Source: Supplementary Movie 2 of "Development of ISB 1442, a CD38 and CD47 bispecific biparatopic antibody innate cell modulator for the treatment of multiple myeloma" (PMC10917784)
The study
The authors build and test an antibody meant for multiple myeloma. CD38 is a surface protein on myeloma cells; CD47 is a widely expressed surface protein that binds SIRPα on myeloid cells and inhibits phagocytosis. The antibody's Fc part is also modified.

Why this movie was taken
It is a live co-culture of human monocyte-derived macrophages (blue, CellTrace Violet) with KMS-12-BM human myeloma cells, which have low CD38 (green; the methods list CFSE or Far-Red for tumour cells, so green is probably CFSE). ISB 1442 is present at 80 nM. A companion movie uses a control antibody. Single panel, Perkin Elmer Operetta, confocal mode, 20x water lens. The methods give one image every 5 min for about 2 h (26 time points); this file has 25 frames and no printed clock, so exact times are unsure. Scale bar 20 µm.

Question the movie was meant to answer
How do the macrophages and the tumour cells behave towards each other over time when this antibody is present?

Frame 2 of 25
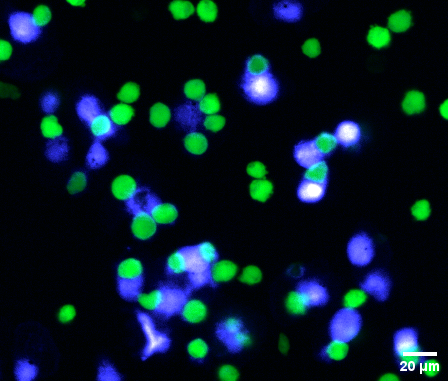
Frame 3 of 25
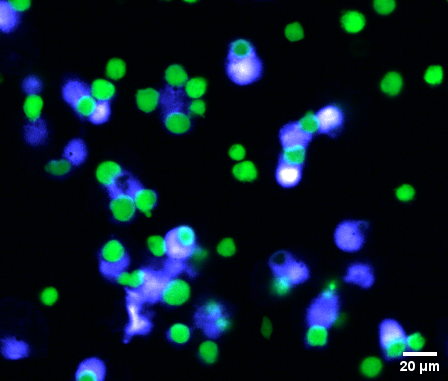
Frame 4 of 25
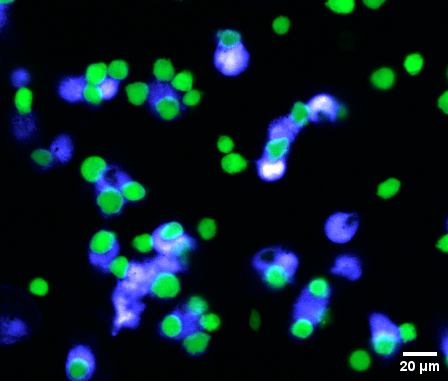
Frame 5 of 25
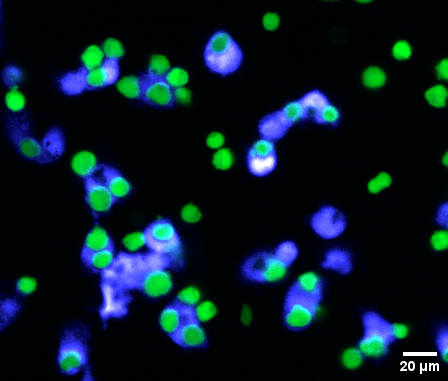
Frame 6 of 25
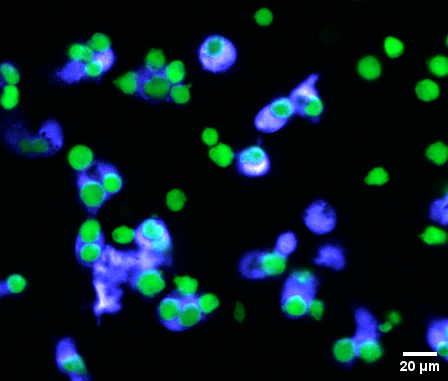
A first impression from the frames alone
A free myeloma cell travels steadily across the field and ends beside an already loaded macrophage. Measured by eye against the immobile dim CFSE spindle at lower centre, this cell shifts in nearly every frame in one direction, up and slightly left, for roughly 80-90 µm by frames 17-18. That is near 1 µm/min if frames are 5 min apart. Another free cell at right keeps almost the same offset from the spindle from frame 2 to 25, so stage drift cannot explain the path. The traveller is not clearly visible as a free cell after frame 17, and a blurred CFSE cell appears at the nearby macrophage's lower edge in frame 18 and stays there, apparently outside, to the end. The link across frames 17-18 is inferred, because that macrophage already had blurred CFSE at its edge. The cell's outline is often irregular or spiky, which would fit amoeboid crawling, possibly up a macrophage chemokine gradient. A weak current carrying a loosely attached cell is the main alternative. This qualifies the summary's statement that tumour cells show little directed behaviour and that macrophages do the finding.

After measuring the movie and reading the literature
Loose myeloma cell drifts onto a loaded macrophage
One unattached myeloma cell really does travel about 80 µm and very probably ends on a macrophage, but all four fast-moving free tracks in this field go up-left while nine barely move, so being carried or rolled along the well bottom is somewhat more likely than crawling, and no test in this movie settles which.

What moved the cell is not settled: the deciding controls (beads, fixed cells, inhibitors) do not exist here, and the one flow test the movie allows, synchronous steps among moving cells, was not significant (p = 0.09).

The journey itself is real, for one cell in one movie. In a co-culture where macrophages eat antibody-coated myeloma cells, a free tumour cell moves 82 µm net along a 90 µm path between frames 2 and 17, directness 0.92. Static cells measured the same way move 2-4 µm in 25 frames, so the strong field drift is not the cause. The pace is uneven: fast, slow in frames 8-14, fast again. Its arrival beside a loaded macrophage is inferred across frames 17-18, but an 11 µm step fits, the gap empties, and nothing sat at that edge before. It stays there, apparently uneaten.

Homing is not supported. The cell passes 9 µm from a macrophage edge in frame 4 without stopping, and over 15 steps its mean cosine with the nearest macrophage is about -0.1. Good alignment with the final macrophage is circular. Its spiky outline is no sign of crawling, since a cell that never travels is as irregular.

Passive carriage of loosely attached cells is my preferred cause, at about 60%. All 4 straight, fast free tracks in this movie go up-left, and in frames 22-23 two loose cells jump 19 µm while two attached neighbours stay. Convection, stage moves and tilt cannot be told apart.

Several measurements speak against it. Nine of 13 free tracks barely move, among them a pair 30-50 µm from the traveller. An automatic vote found no dominant common shift. A cloud of dead-cell fragments, which should drift passively, gave a noisy track that partly reverses. The control well has only 1 of 19 such movers, also up-left; movie 3 has 1 of 71, going right, and movie 4 has 6 of 68 with mixed headings. Undirected crawling by a few cells therefore stays at about 30%.

The paper uses these movies only for phagocytosis; its snapshot shows the traveller unmarked, and Supplementary Fig. 7 shows no motility. Common-direction drift of detached myeloma cells, put down to convective streams, is published (PMC11057410). What is left is one cell ending at a macrophage: an encounter without the macrophage doing the finding, but not evidence that tumour cells seek macrophages.

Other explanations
1. Active, undirected crawling by a motile minority, about 30%. For: directness 0.92, pauses, 9 of 13 free tracks static, no significant synchrony. Against: 4 of 4 movers share a heading; roundness; 19 µm jumps in 2 of 2 tracked loose cells.
2. Chemotaxis to macrophages, or this one, about 7%. For: step cosine to the final macrophage 0.82-1.00 in 13 of 15 steps, but the target was chosen because the path ended there; last three steps longer. Against: mean cosine to the nearest macrophage about -0.1 over 15 steps; it passes 9 µm (centre to edge) from one in frame 4 without stopping; no macrophage process reaches out with blue raised sixfold.
3. Stage drift or registration error, under 3%: static references hold.
Separate question: that a different cell reaches the macrophage, about 8%; the path would stand.

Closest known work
Nearest, opened (passages): PMC11057410, time-lapse of INA-6 myeloma cells shed from aggregates on stromal cells; all detached cells moved in similar directions, suggesting entrainment in convective streams from temperature gradients. Same: loose myeloma cells, common heading. Differs: no macrophages, no antibody, other line. Left as new: only that one such cell ends at a macrophage.
PMC9763939, opened: B-leukaemia and lymphoma lines confined under agarose because medium shear makes artefacts with low-adhesive cells; protrusive cells that do not translocate, like k41.
PMC3164673, opened: myeloma cells migrate to CXCL12 in transwells; capability only.
PMC4622648, opened: daratumumab, macrophages engulf several Daudi cells in sequence; no target motility in the passages read.
PMC4294328, abstract only: myeloma attracts monocytes, the reverse direction.
PMC11355451, abstract only: stage relocation causes field offset.

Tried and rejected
- Stage drift as cause: rejected.
- Voting registration was noisy in late frames; spindle plus k23 used instead.
- Scale bar entered early track lists as false movers; masked.
- First free-cell filter found none in the control, because of its blue background; redone with subtraction.
- Automatic links after frame 17 slid onto macrophage cargo; not used, end judged by eye.
- Shared pulses: not significant.
- Fragment cloud as passive tracer: noisy, reverses in frames 17-20; dropped as support.
- Common-shift vote: no dominant shift; the 22-23 jump rests on two cells' listed positions.
- Protrusion direction: usable in only 2-5 frames per cell.

